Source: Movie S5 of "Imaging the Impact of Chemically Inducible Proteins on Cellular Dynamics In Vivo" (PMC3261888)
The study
The authors film human breast cancer cells (MDA-MB-231-luc-D3H2LN, "231LN") in living shell-less chick embryos while controlling the level of one protein with a small molecule, Shield-1. The protein is E-cadherin, a cell-cell adhesion protein, fused to zsGreen and a destabilization domain (DD). The DD sends the fusion for degradation by the proteasome unless Shield-1 binds it. 231LN cells make negligible E-cadherin of their own.

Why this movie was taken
It tests one Shield-1 dose, an estimated final 0.2 µM given intravenously, in the embryo. Cells were injected into a vein and left about five days to form micrometastases in the chorioallantoic membrane. Single panel: green is Ecad-zsG-DD; orange-yellow is tdTomato, which fills the cytoplasm of the tumour cells. Each frame is a maximum intensity projection of a spinning disk confocal stack. The printed clock runs from 00:00 to 12:00 hrs; 37 frames, so about 20 min apart if evenly spaced. Scale bar 25 µm.

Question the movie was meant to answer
At this dose, what happens over time to the amount and location of the green signal and to the shape and arrangement of the cells, if anything?

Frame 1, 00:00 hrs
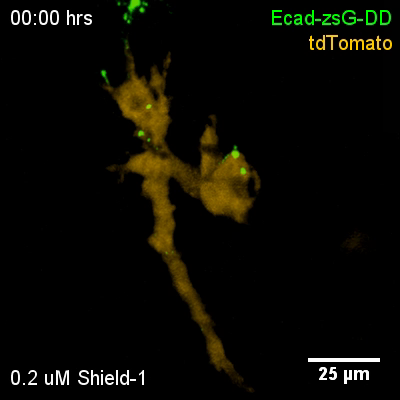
These are 231LN breast cancer cells that lodged in the chorioallantoic membrane and formed a small micrometastasis. They make almost no E-cadherin of their own, so any adhesion through that protein must come from the engineered fusion. E-cadherin normally spans the membrane, binds E-cadherin on a neighbour and couples through catenins to actin, holding cells in compact contact. Here the DD sends each new fusion molecule to the proteasome unless Shield-1 binds it. The experiment asks whether an estimated 0.2 µM lets enough fusion survive to reach cell borders and change how the cells are arranged.

At clock zero the fusion is scarce and punctate. Bright spots sit on or near the cell bodies, a streak and fainter dots mark the tips of two of the upper cell's protrusions, and only a faint row of dots follows an edge in the compact group, perhaps an early or residual contact; no continuous junction is visible. The spots could be vesicles, fusion that escaped degradation, or zsGreen aggregates. Vehicle-treated cells carrying this fusion show puncta in the authors' culture movie too, so spots alone do not show that Shield-1 is acting. A bright clump beyond the uppermost cell has little tdTomato with it, so it may be shed material or a poorly labelled cell.

The cells look mesenchymal: the upper one bears several thin protrusions, and below it a process tapers away for more than 50 µm. Cell bodies touch or overlap, but projection can make stacked cells look joined.

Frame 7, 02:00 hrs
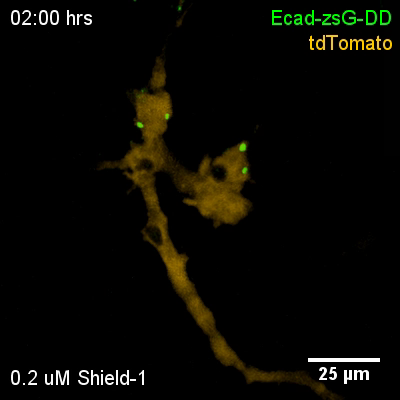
Two hours in, the tumour cells are still behaving as motile mesenchymal cells, with no sign that the fusion is building up at their borders. The long process has advanced its tip by at least 30 µm, turning as it went and flaring briefly before thinning, which fits actin-driven protrusion, probably guided by matrix or a vessel that is not labelled. The upper cell has exchanged its several spikes for one main upward extension. As one spike withdrew, by 00:40, the fusion at its tip lay outside the cell as a detached streak and spot, so the retracting protrusion probably shed it.

The row of Ecad-zsG-DD dots in the compact group has disappeared, which argues against its being the start of a stable junction. Paired bright puncta persist on the upper cell and the compact group without growing and travel with them, as vesicles or aggregates would. The clump above has largely left view, so its loss need not mean degradation.

Round tdTomato-free areas about 6 µm wide have appeared, either vacuoles or gaps enclosed by curling cell arms. Accumulation may simply lag, since synthesis, zsGreen maturation and trafficking take time.

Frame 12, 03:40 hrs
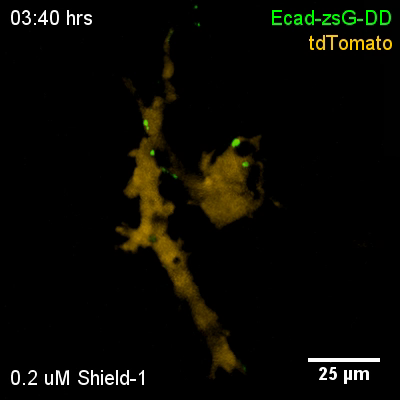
The elongated cell now reverses and withdraws its long process. Over the last hour the tip pulls back at least 35 µm, about half of it in the final 20 minutes, leaving a blunter, forked end. Myosin contraction after loss of distal adhesion is a likely cause. Short lobes push out around the middle of this cell column, so protrusion is being redirected while the cells stay mesenchymal.

The fusion still builds no border. The four main puncta do not grow and ride with the cells; they saturate the display, so their size is a safer guide than their brightness. Faint dots on the bridge to the compact group appear only now, too briefly to call a junction. That bridge has also thinned, the opposite of strengthening contact.

My earlier "holes" are probably of two kinds. The compact group's opened into a cleft that then filled, and one in the column opened sideways, so these were gaps between cell arms. Another, lower in the column, shrank to about 3 µm and gained dim green signal, as a vacuole collecting fusion for degradation might, though autofluorescence is possible.

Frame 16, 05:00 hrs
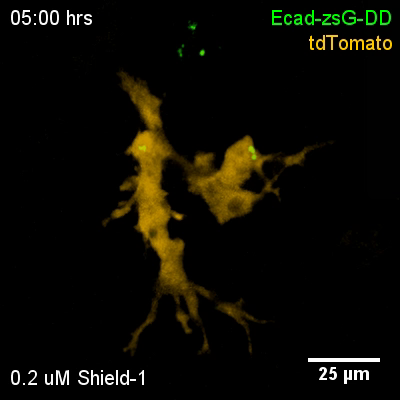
The tumour cells are redirecting their protrusions and remain motile and mesenchymal. The elongated cell keeps withdrawing its single process, then between 04:00 and 04:20 draws it into a thicker end with fine spikes. By 05:00 several branched arms reach roughly 25 µm, probably actin-driven probing of the matrix from many sites at once. All the cells look about a third brighter in tdTomato at 05:00 than 20 minutes earlier, so some thin arms may have become visible rather than newly grown. The upper cell's thin extension beads and breaks up as the neighbouring branch thickens, while the compact group sends out a new arm of about 25 µm, so it is opening out rather than compacting.

The fusion still forms no border. A short streak near the bridge vanishes by 04:40, and the puncta in each group draw closer together, consistent with vesicle transport or the shifting of aggregates. The bridge narrowed to a thread, then widened without lasting fusion there, so the thinning I noted was a passing fluctuation.

Bright fusion clumps reappear above the upper cell, mostly without tdTomato. At 04:00 and 04:20 dots trail between them and the breaking extension, and at 04:20 the extension's end bead itself carries a fusion spot, so some of this material was probably shed from that protrusion. Debris carried by an unlabelled cell remains possible.

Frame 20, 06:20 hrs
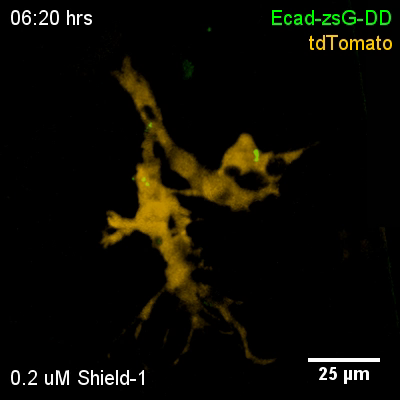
The tumour cells are separating along the column, with no build-up of adhesion. The column's cell body contracts about 11 µm away from the upper cell, nearly all of it after 05:20, leaving a neck only about 4 µm wide. The upper cell's connection to the compact group meanwhile broadens, and a new thin strand links that group to the column, so contacts are being exchanged. A side arm grows from the column and forks by 06:20. Several of the branched arms thin or fragment, as retraction or loss of focus would produce, while one stays long.

The paired puncta travel with the column body, so I was probably wrong to assign them to the upper cell. The compact group's puncta merge into one object, favouring vesicles or aggregates. The clump beyond the upper cell dims to a diffuse patch, by dispersal or defocus. A few fusion dots appear where the upper cell meets the neck, faintly from 06:00. They could be contact remnants or vesicles, and they form no continuous junction. The presumed vacuole keeps its dim green signal.

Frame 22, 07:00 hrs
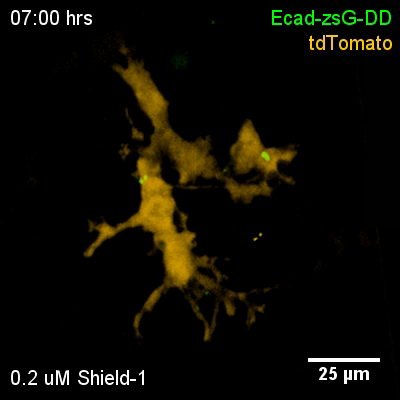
The upper cell is now pulling out of the compact group, so the connection that broadened earlier did not become stable adhesion. Its cytoplasm gathers toward the column while the bridge narrows by 06:40, and by 07:00 a gap of about 5 µm largely separates the cell from the group's triangular body. Thin strands remain, as retraction fibres might when myosin contraction draws in a cell's rear, though part of the bridge could lie out of focus.

My reading of separation along the column was premature: the neck there has thickened again, by renewed contact or overlap.

The fusion dots at that neck dim rather than grow into a junction. Faint dots appear at the parting site only at 07:00, perhaps contact remnants or vesicles. The main puncta stay bright and compact, with no border signal.

The column's side arm advances about 7 µm by 06:40, then holds, while the longest lower arm retracts and shorter branches spread, so mesenchymal probing continues.

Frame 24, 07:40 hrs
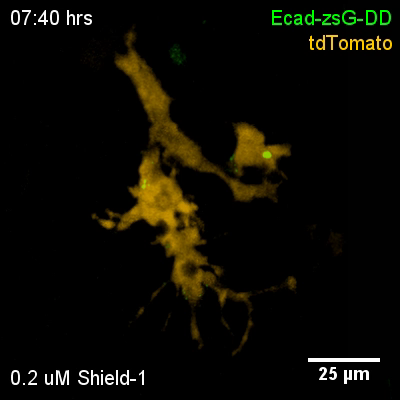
The upper cell is remodelling its link to the compact group instead of leaving it. By 07:20 its rear tapers to a thread, which by 07:40 is a thicker process continuous with the group's lower lobe. My reading that it was pulling out was therefore at least incomplete: the lobe, similarly dim in tdTomato, may be part of this cell. The fine strand from the column instead breaks and withdraws.

The fusion shows a few dots along the triangular body's edge facing the upper cell, a short streak at 07:20 that is scattered by 07:40. No cell clearly abuts that edge, so contact remnants or surface vesicles fit better than a junction. The column's puncta almost vanish at 07:20 and return as a smaller cluster, probably through focus as well as vesicle movement.

The column becomes ragged, with gaps and a round dark area, perhaps a vacuole or nucleus. Its side arm shortens while a lower branch lengthens downward, so protrusive remodelling continues without compaction.

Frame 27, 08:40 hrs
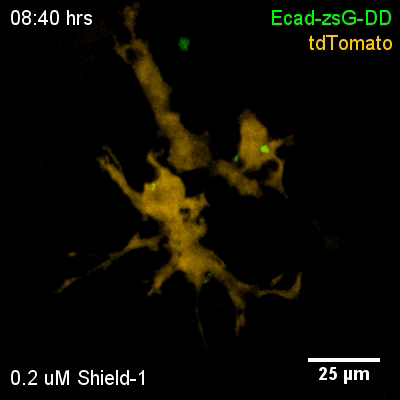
The tumour cells are now loosening from one another while protruding strongly. The column pulls clear of the upper cell: their neck is a wisp by 08:00, and by 08:40 a curled process ends a few micrometres short of it. The upper cell's tip advances about 8 µm while its rear gathers into a broad mass and its link to the compact group's lower lobe thins almost to nothing. That lobe now meets the triangular body, which weakens my suggestion that it belongs to the upper cell.

As the neck gives way, the column's puncta spread along the withdrawing edge, then regroup inside the cell body, as vesicles or aggregates might. Dots beside the triangular body condense into one spot, still no junction.

The column extends a roughly 35 µm lower arm and an upward one of about 20 µm, perhaps the old side arm swung round. Its lower dark area fills in, so it was probably a vacuole or gap rather than a nucleus.

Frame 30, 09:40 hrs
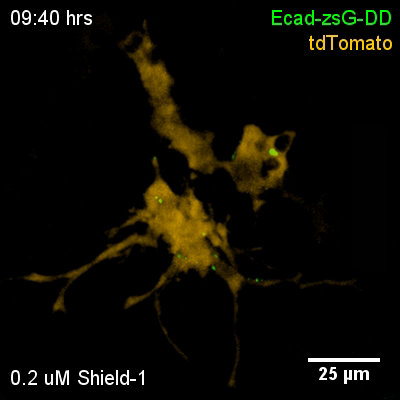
The column is contracting at its centre while sending thin arms outward, so it stays mesenchymal and apart from the upper cell. Its upward arm collapses by 09:00 and its body shortens by roughly 10 µm. The hooked lower arm straightens and gains about 17 µm by 09:00, then nearly holds; the downward arm lengthens similarly by 09:20, and the arm on the column's opposite side forks and gains at least 12 µm. The column is therefore reaching out on several sides at once. Actin-driven extension balanced by myosin tension would fit.

My "loosening" reading holds only for the column: the upper cell rejoins the compact group broadly by 09:00, then thins to a narrow neck by 09:40 as the group rounds up.

More small fusion dots now mark the column, about ten at a time against typically five or six earlier. A fine row along its lower free edge at 09:00 disperses by 09:20; others persist at the upward process's tip and appear along an arm. Slightly more fusion may be surviving and moving, though focus could contribute. With no labelled neighbour there and no signal filling the re-formed link, these dots look like vesicles or surface clusters rather than junctions.

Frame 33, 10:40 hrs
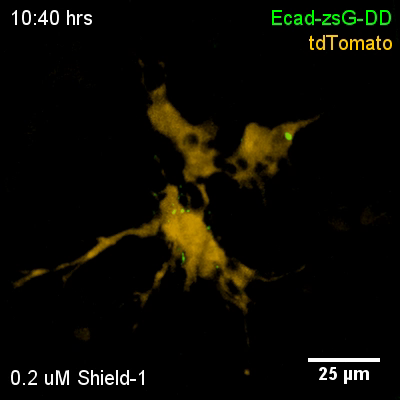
The tumour cells are now pulling in much of their reach, with contraction outweighing protrusion. After 10:00 the upper cell's broad front withdraws nearly 20 µm, leaving thin strands. The column's downward arm thins into fragments by 10:20 and its opposite side arm shortens, while its long forked arm persists. This looks like myosin-driven retraction after failed matrix grip. The compact group still grows a new spike of about 10 µm, so the cells remain mesenchymal.

The upper cell's neck to the group breaks by 10:00, is touched again at 10:20, then is barely bridged. Fusion dots at the group's edge fade instead of spreading along this contact. The column again reaches almost to the upper cell, with scattered dots between them and a short streak on its far edge, but no junction.

One dot stays where the column's upward process had ended after that process withdrew, so some fusion is probably on membrane left behind rather than in mobile vesicles. Round dark areas, perhaps macropinosomes, come and go in all the cells.

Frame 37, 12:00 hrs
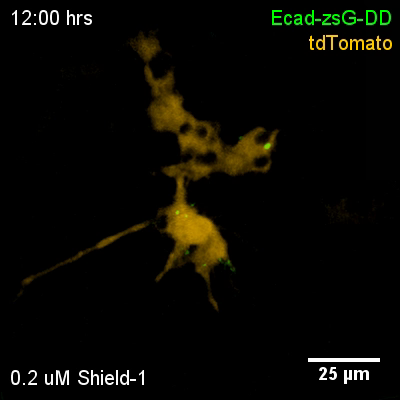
The upper cell and the compact group now draw together, but apparently without E-cadherin building a junction. Their thread-like link thickens from 11:00 and is broad by 11:40, while the group pulls in its spike by about 12 µm. The fusion stays in one bright punctum and a few dots on the group's outer edge, leaving the new link bare, so other adhesion molecules or simple overlap could explain it. My reading of net retraction no longer fits the upper cell, whose front re-advances by roughly 15 µm around a dark hole, regaining most of the ground it had lost.

The column parts from the upper cell by 11:20, then reaches it by 12:00 with a process about 10 µm long. Its lower arms shorten, leaving fusion dots beyond the cell edge, which supports membrane remnants. The long arm persists, though its base has almost disappeared.

Over 12 hours there was no net build-up of fusion: the column carried roughly ten small dots at a time from 09:00 to 11:40 but about eight at 12:00, and the large puncta ended smaller than they began. No lasting border formed and the cells stayed mesenchymal. This dose probably stabilises too little fusion for junctions, although later accumulation remains possible.

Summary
The DD sends new E-cadherin fusion to the proteasome unless Shield-1 protects it. Enough fusion must survive, reach the surface and bind fusion on a neighbour before cells can be held together through catenins and actin. In culture, restoring E-cadherin to MDA-MB-231 cells brings catenins to contacts and gives epithelium-like clusters, though not a full loss of mesenchymal traits (PMC2656544). Here that sequence never visibly went to completion. At 00:00 the fusion sat in a few bright puncta, at the tips of some protrusions and in one brief row of dots, and the cells were mesenchymal, one bearing a process over 50 µm long. That process advanced until about 02:00, withdrew by 03:40 and was replaced by several branched arms by 05:00. From 06:20 to 12:00 the cells repeatedly joined, thinned and parted, probably by actin protrusion and myosin contraction. From 09:00 to 11:40 small fusion dots were roughly twice as numerous on the column as before, then eased, while the large puncta ended smaller than they began. By 12:00 the upper cell and compact group were broadly joined, but no fusion lined that link. The column had become more compact, yet kept a long arm and touched the upper cell through a narrow process.

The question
At this dose the fusion stayed sparse and punctate, with no sustained rise and no lasting border. It covered only about 1 to 2% of the cell area throughout, and the cells remained protrusive and kept changing contacts. Frames at 00:00, 05:00, 07:00, 09:40 and 12:00 show this; 09:40 shows the extra dots, and 12:00 the unlined link. The authors' companion movies give the contrast: in embryos at 0.5 and 1.0 µM the same fusion covers far more of the cells, rises over about 12 hours and lines borders in compact groups. In culture, 0.2 µM already puts fusion along contacts. Some puncta occur with vehicle alone, so the spots here need not reflect Shield-1. With zsGreen-DD alone, an embryo at this estimated dose became greener and then faded over 12 hours, so the drug can probably reach such cells, perhaps briefly. The answer is therefore clear for this one group and supports too little stabilised fusion. It is still partial for the dose itself: there is no vehicle-treated embryo with this fusion in the movies compared, the time of injection relative to 00:00 is not given, display settings may differ, and bright tdTomato, saturation and focus can hide or distort weak signal. Poor delivery, poor trafficking or later accumulation could contribute.

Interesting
First, fusion remained at or beyond cell edges after processes withdrew: a streak at a spike tip was outside the cell by 00:40, dots trailed from a breaking extension at 04:00 to 04:20, one dot held its place from 09:40 to 10:40 as its process left, and more lay beyond the edge at 12:00. Cells may leave membrane carrying the fusion behind, as retraction fibres and migrasomes do elsewhere (PMC9786993). Confidence is moderate; a separate membrane label, faster imaging and electron microscopy of the same site would test it.

Second, round tdTomato-free areas came and went and were prominent in the upper cell and compact group by 12:00. They could be macropinosomes, stress vacuoles or gaps between cell arms. I am confident they exist, but not what they are. Fluorescent dextran uptake, a membrane label and unilluminated controls would separate these.

Third, one cell replaced a single long process with many branched arms between 03:40 and 05:00, although all cells also became brighter at 05:00, which may have revealed some arms. This could mean lost guidance from a vessel or matrix, or a shift in Rac/Rho balance; confidence in the switch is high, in its cause low. Labelling vessels and collagen, with Rac or Rho biosensors and inhibitors, would test it.

